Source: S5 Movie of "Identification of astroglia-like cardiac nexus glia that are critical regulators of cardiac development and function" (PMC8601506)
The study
The authors examine cells in the heart that express gfap, a gene typical of astroglia, mainly in zebrafish. They remove these cells in different ways and places and test whether heart function depends on them.

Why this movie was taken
It belongs to a set comparing laser ablation in the outflow tract, ventricle or atrium. Here gfap+ cells were ablated in the ventricle only, in an otherwise wild-type larva; per the text, Tg(gfap:nucGFP) fish were ablated at 5 days postfertilization and filmed at 6 days. The view is grey-scale bright-field on a spinning disc confocal, so no marker is shown. The larva is in agar, heart against the glass, without anaesthetic during filming. Capture was 30 frames per second; the methods give 1-minute recordings, but the file's playback timing is uncertain and many frames are repeats. No clock, scale bar or chamber labels are visible in the frames supplied. The file appears to be a screen recording; its last usable frame shows a computer desktop, not the specimen.

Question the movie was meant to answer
How does the heart beat, in rate and rhythm, after gfap+ cells are ablated in the ventricle?

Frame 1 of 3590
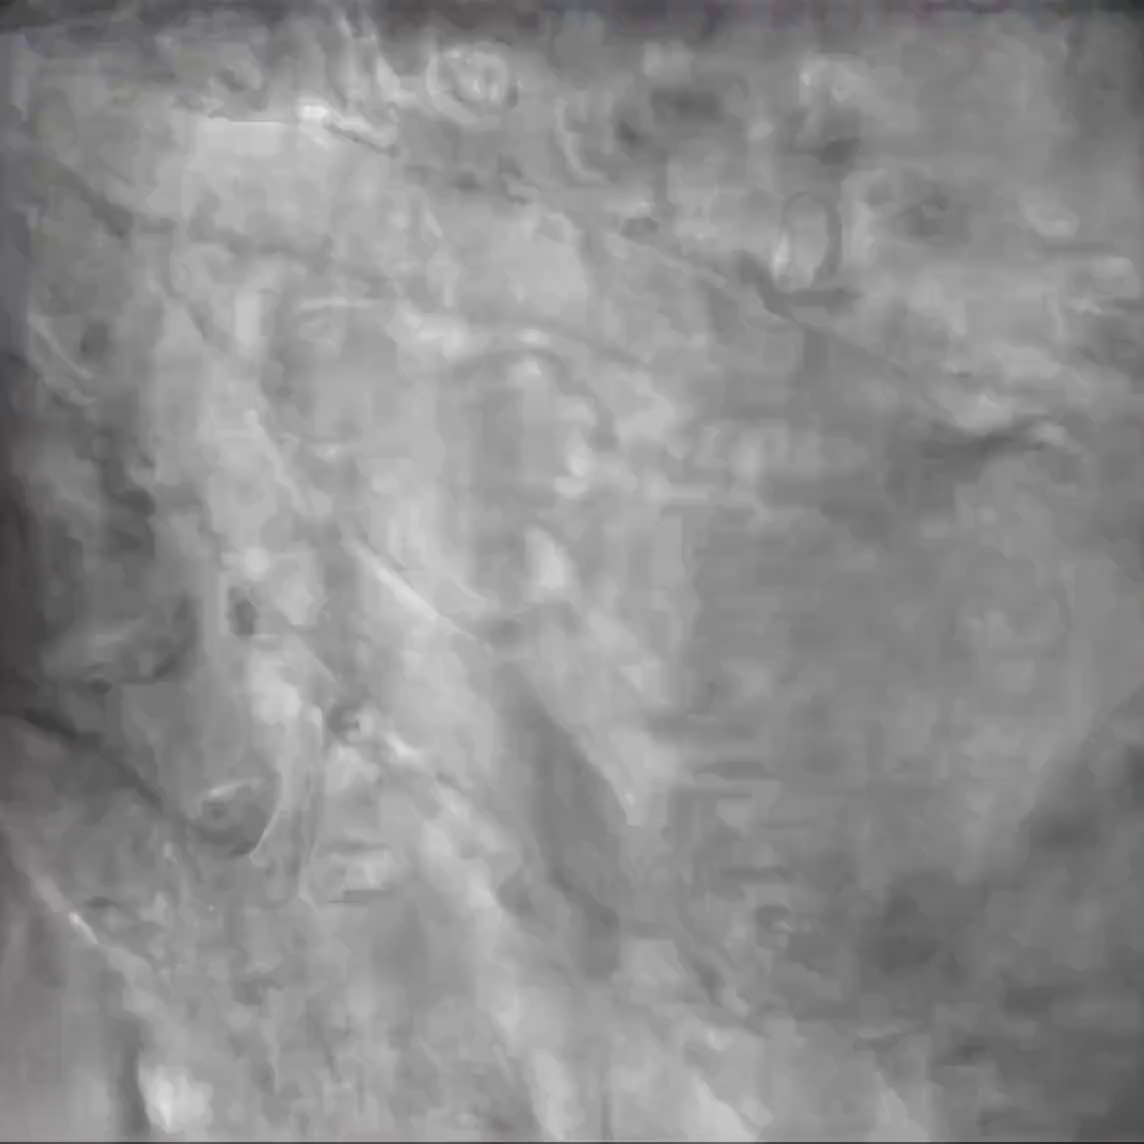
The larval zebrafish heart is a two-chambered pump: blood enters the atrium from the sinus venosus, crosses the atrioventricular canal into the ventricle, and leaves through the outflow tract. From other work, pacemaker cardiomyocytes near the venous inlet start each beat. Excitation spreads through the gap-junction-coupled atrial muscle, slows at the canal and then activates the ventricle, so the chambers contract in sequence. Autonomic nerves come to adjust this intrinsic rhythm as the larva matures. The gfap+ cells resemble astroglia, and they could act on muscle, nerves or conduction. Here they were ablated in the ventricle only, one day earlier, which leaves those in the atrium and outflow tract untargeted and asks whether the ventricular population helps set rate or rhythm.

The heart region still has organised tissue a day after ablation: a broad, rather uniform area with a curved far border is probably a heart chamber or the pericardial space around it, flanked by oblique bands of neighbouring tissue. Natural refraction supplies the contrast, so neither the gfap+ cells nor their loss can be seen. I cannot confidently tell atrium from ventricle, or filling from contraction; a single frame gives no rate, and compression blurs the walls.

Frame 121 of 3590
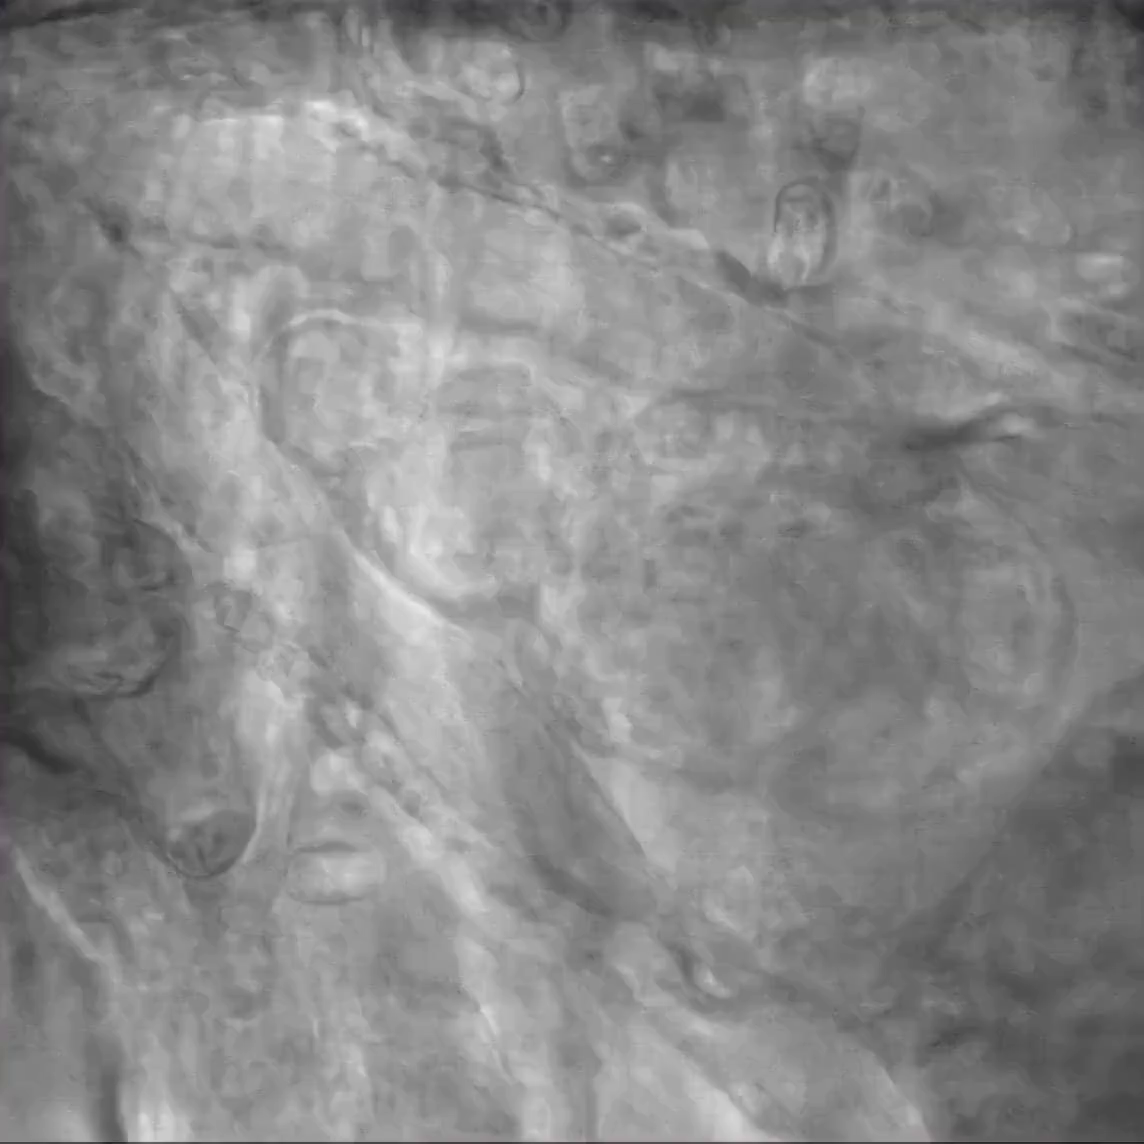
The heart beats steadily a day after ventricular ablation, completing about six cycles here at roughly one beat per 20 file frames. The broad chamber does most of the visible work. It becomes round and dark, with clear walls at both its near edge and far border, then shrinks and leaves a pale crescent inside the far border. It is probably the ventricle filling and ejecting, with the crescent as pericardial fluid taking up the room it vacates. At the current frame it is round and full. The smaller central compartment with its cup-like lower wall changes in the opposite sense, as a bulbus arteriosus should when it receives each ejection. The bright curved margin beneath the cup hardly moves, so the chambers deform against fixed tissue.

The round-ended neighbouring structure and adjoining tissue jerk toward the heart several times and return, at intervals that do not match the beat. In an unanaesthetised larva a jaw or gill movement is the likeliest cause. File playback timing is uncertain, so a rate in beats per minute would be provisional.

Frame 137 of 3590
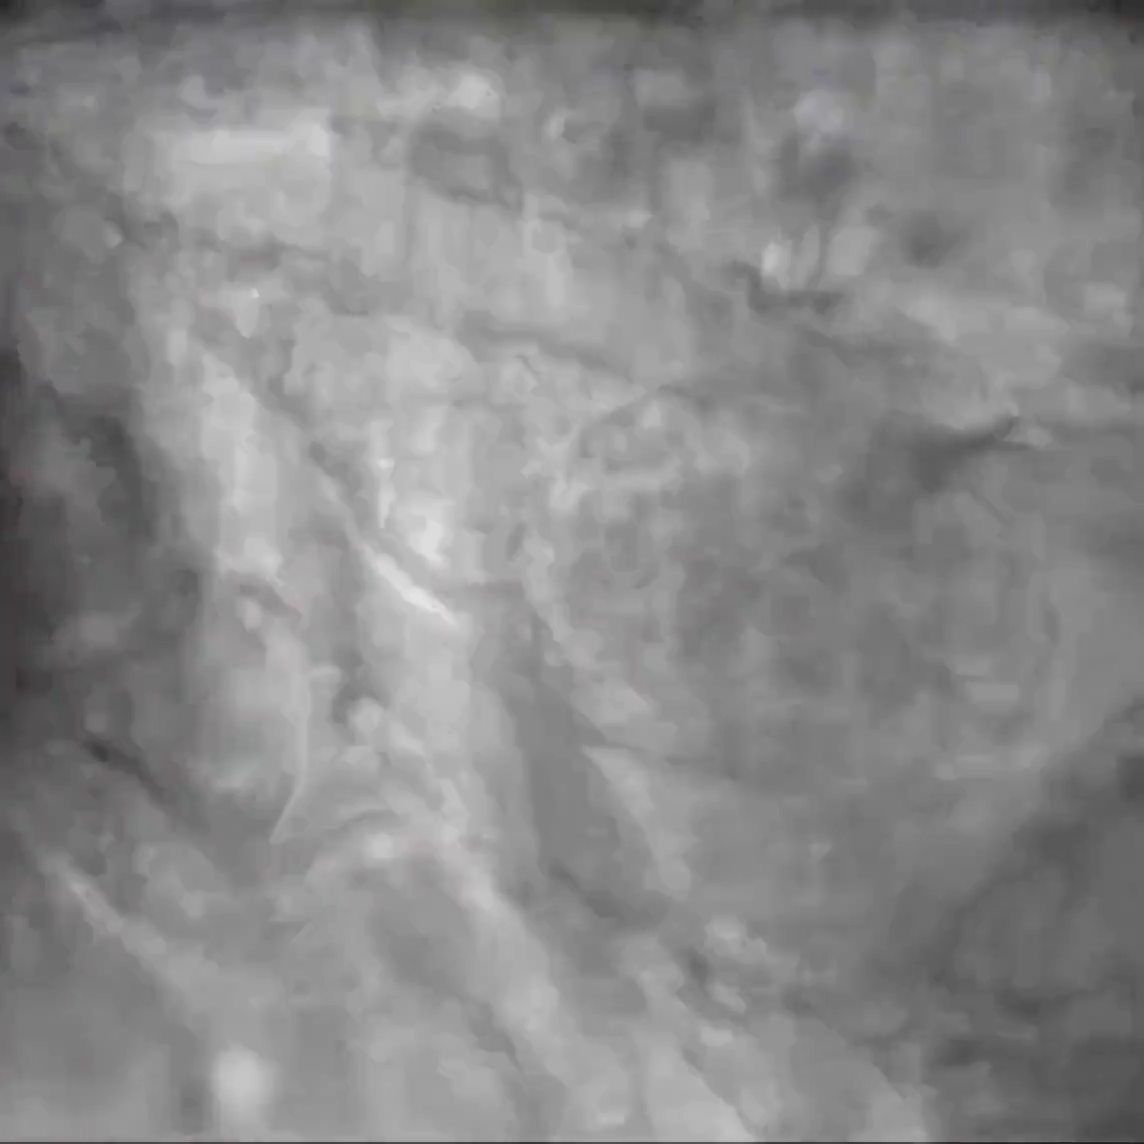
The ventricle probably passes through less than one beat here, because the interval is shorter than a cycle of about 20 frames. The broad chamber is round and full at the start and is round again near the end, with its near edge pressing toward the central compartment, which is then narrow. That pairing fits a ventricle full of blood beside a bulbus that has given up the last ejection. The frames between are blurred and the recording briefly holds, so the ejection itself is not clearly caught.

The neighbouring tissue shifts toward the heart more than once, including near the end while the ventricle is full. Its displaced states recur sooner than the heartbeat does, which argues against simple tugging by the heart and favours jaw or gill movement, although two excursions are too few to exclude a link.

The two similar displaced states are therefore not two heartbeats, and nothing here suggests a missed or extra one.

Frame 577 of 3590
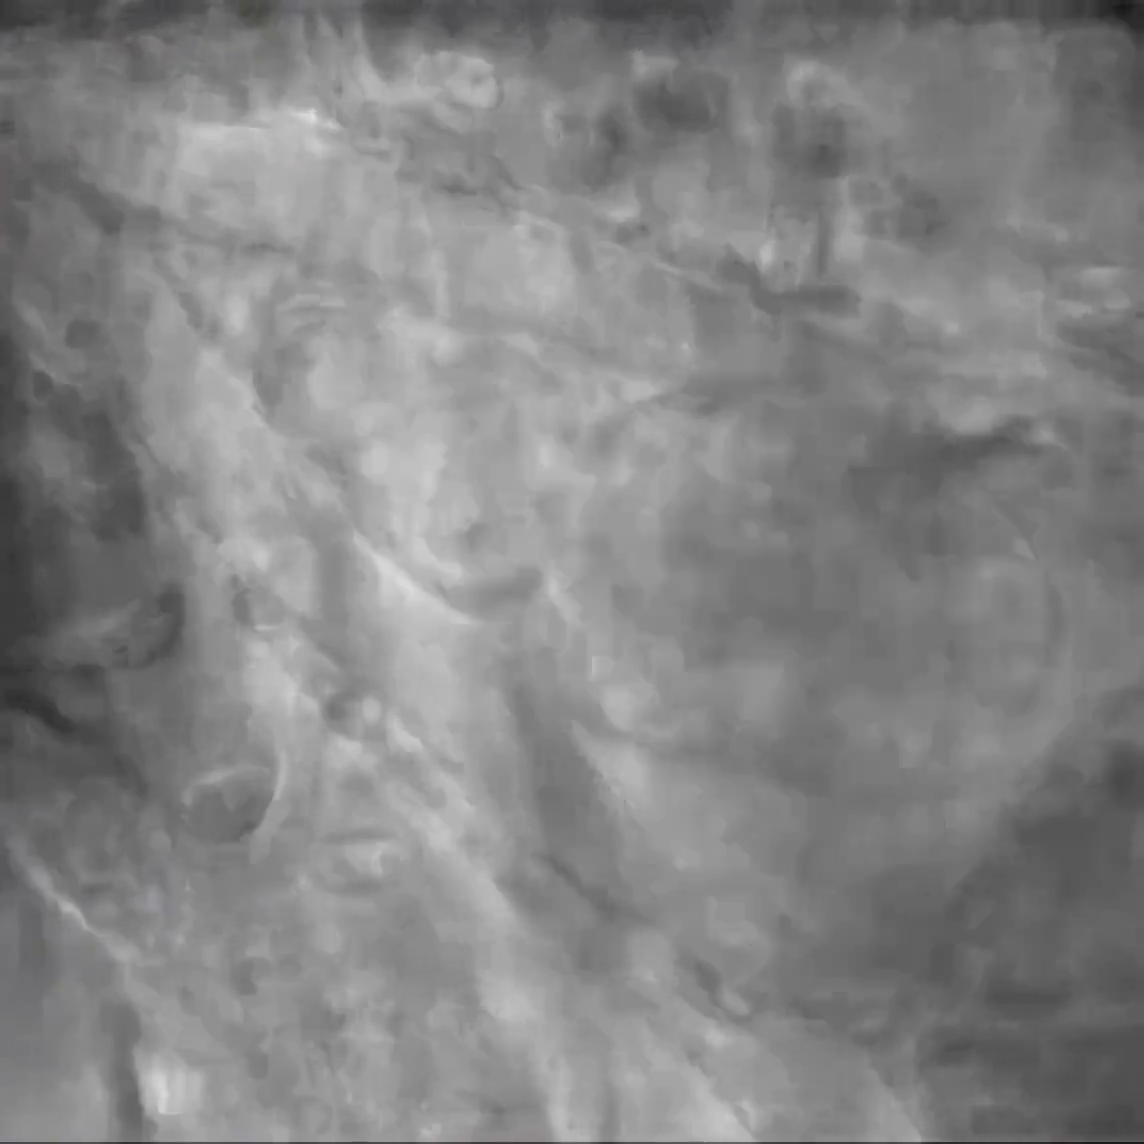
The heart keeps beating regularly through about 22 cycles, one per roughly 20 frames. The broad chamber, probably the ventricle, rounds up and then shrinks away from its far border, while the central cup, probably the bulbus arteriosus, widens after each ejection and narrows again. A third region shares the cycle: below the broad chamber and beside the dark wedge, the tissue is dark when the ventricle is contracted and pale when it is full. An atrium that holds blood while the ventricle empties, then passes it on, would do this. The current frame is near ventricular filling.

The round-ended neighbour makes at least a dozen brief excursions toward the heart, at all stages of the beat. It is displaced at times with the ventricle full and at times with it contracted. This points to jaw or gill movement with its own timing.

No pause stands out in this interval, and the contraction sequence looks intact a day after ventricular ablation.

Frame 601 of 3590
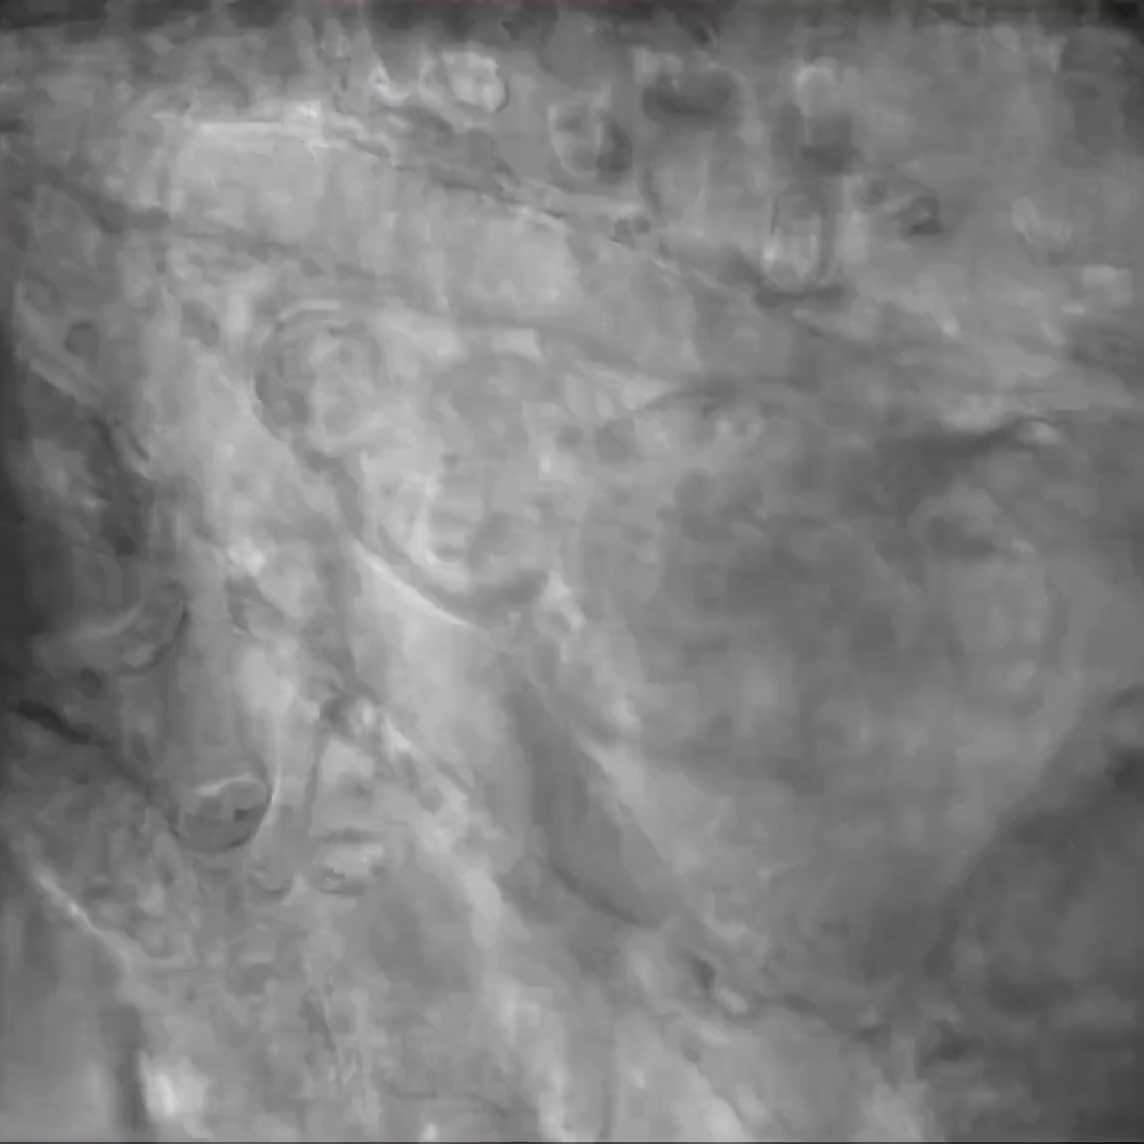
The ventricle ejects and refills once here. The broad chamber is full at the start, contracts so that a strong pale crescent opens inside its far border, and is round and full again by the current frame, 24 frames later. While it is contracted, the region below it is dark, as expected if the atrium has filled with blood. When the ventricle is full again that region is pale, as expected once the atrium has emptied into it. The bright margin beneath the central cup barely moves, so the chambers change shape instead of the whole heart shifting.

The central cup is probably the bulbus arteriosus, an elastic chamber that receives the ejected blood and does not contract itself in fish (PMC8596013). The small rounded structure at its upper end would then be its outlet end.

The neighbouring structure jerks toward the heart once, early, and is back before the ventricle has emptied fully, which fits a separate jaw or gill movement. One beat plus a fraction within 24 frames agrees with the usual cycle of about 20 frames.

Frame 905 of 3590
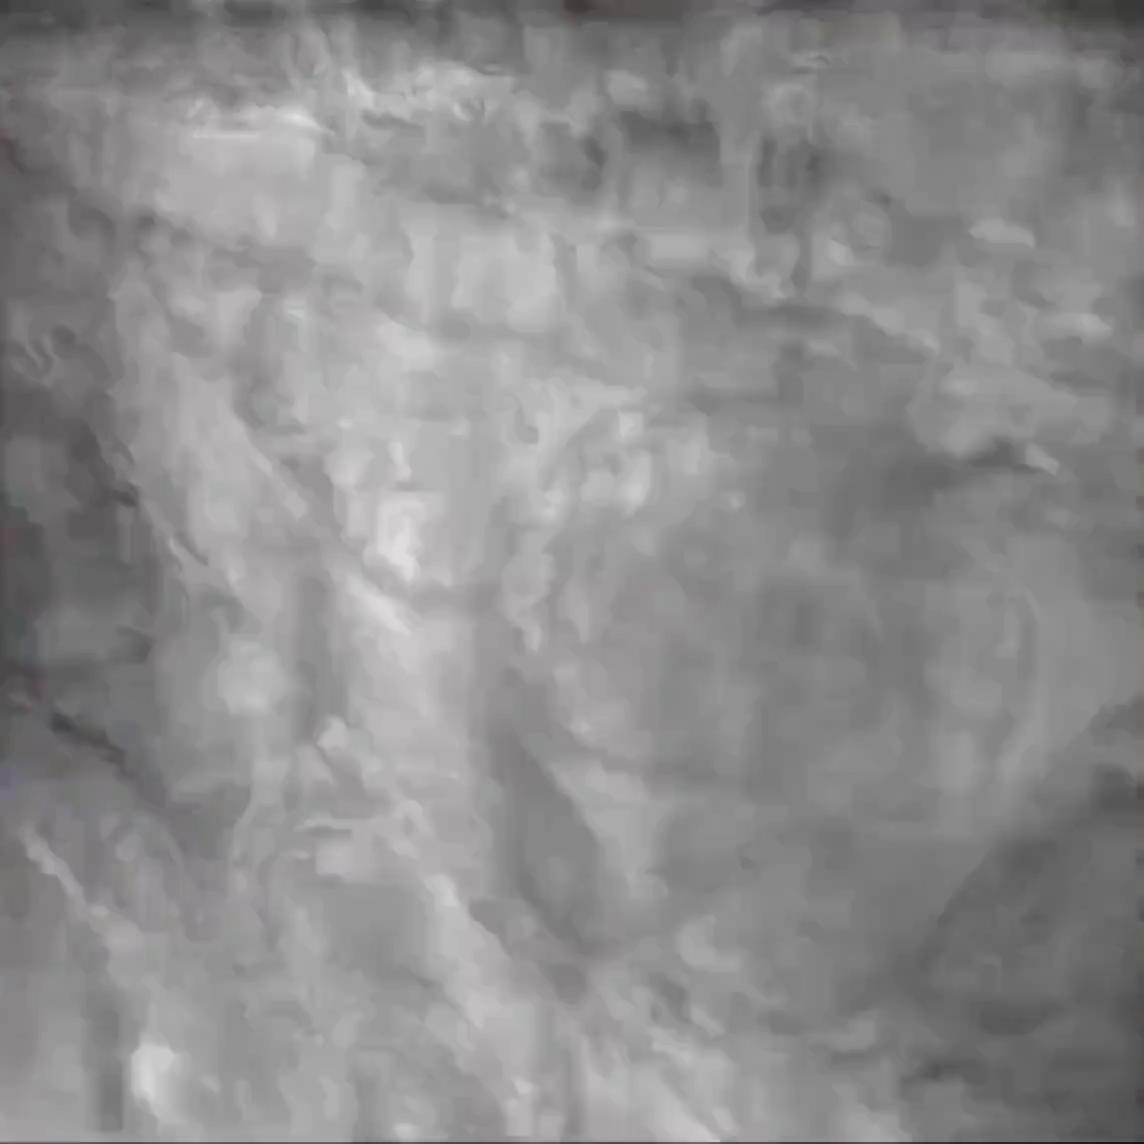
Three compartments now clearly trade volume in sequence. The broad chamber alternates between round with its near edge pressing forward, as now, and shrunken with a pale crescent inside its far border. The central cup is full when the broad chamber has just shrunk and narrow when it is round. The region below the broad chamber darkens as that chamber shrinks and pales as it fills. An atrium lying below, a ventricle in the middle and a bulbus arteriosus at the outflow end would produce this pattern. In a wild-type larva filmed in the same view, a blood-dark atrium lies in that lower position and empties as the ventricle above it fills.

The broad chamber is therefore probably the ventricle, and the cup the bulbus. If so, the present state is a filled ventricle with the atrium emptied, and the chamber in which gfap+ cells were targeted still contracts and relaxes fully enough to distend the bulbus.

About 15 beats fit in this interval at one per 20 frames, without an evident break. The round-ended neighbour makes several excursions at various stages of the beat.

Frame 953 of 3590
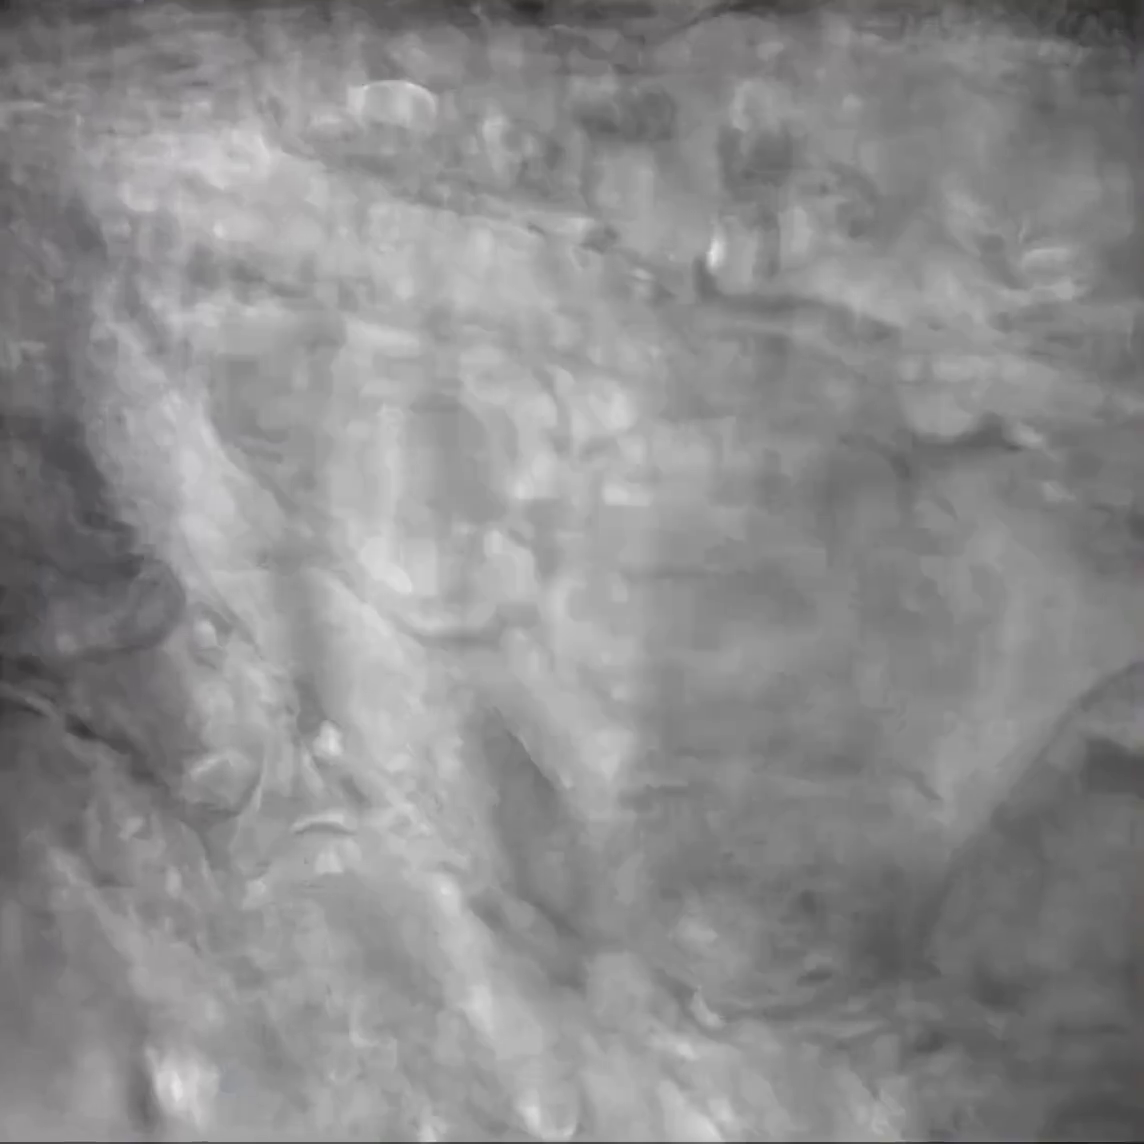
The heart completes a little more than two beats here, and the ventricle fills and ejects promptly each time. The broad chamber is round and full at the start, contracts as the central cup swells into a full outline with a ring-like upper structure, and shows a strong far crescent next. It is round again about 18 frames after the start, contracts, and is round once more about 24 frames later. At the current frame the cup is full and elongated, as expected when a bulbus has just received the ventricle's ejection.

Around this part of the movie the beat interval averages a little over 20 frames. If the 3,590-frame file plays in the one minute given in the methods, that is close to 180 beats per minute, plausible for a larva of this age but dependent on that assumption.

The small upper structure looks largest when the cup is full, which fits the outlet end of a bulbus distending during ejection. Neighbouring tissue shifts once with the ventricle filling and again with it full, favouring jaw or gill movement over heartbeat tugging.

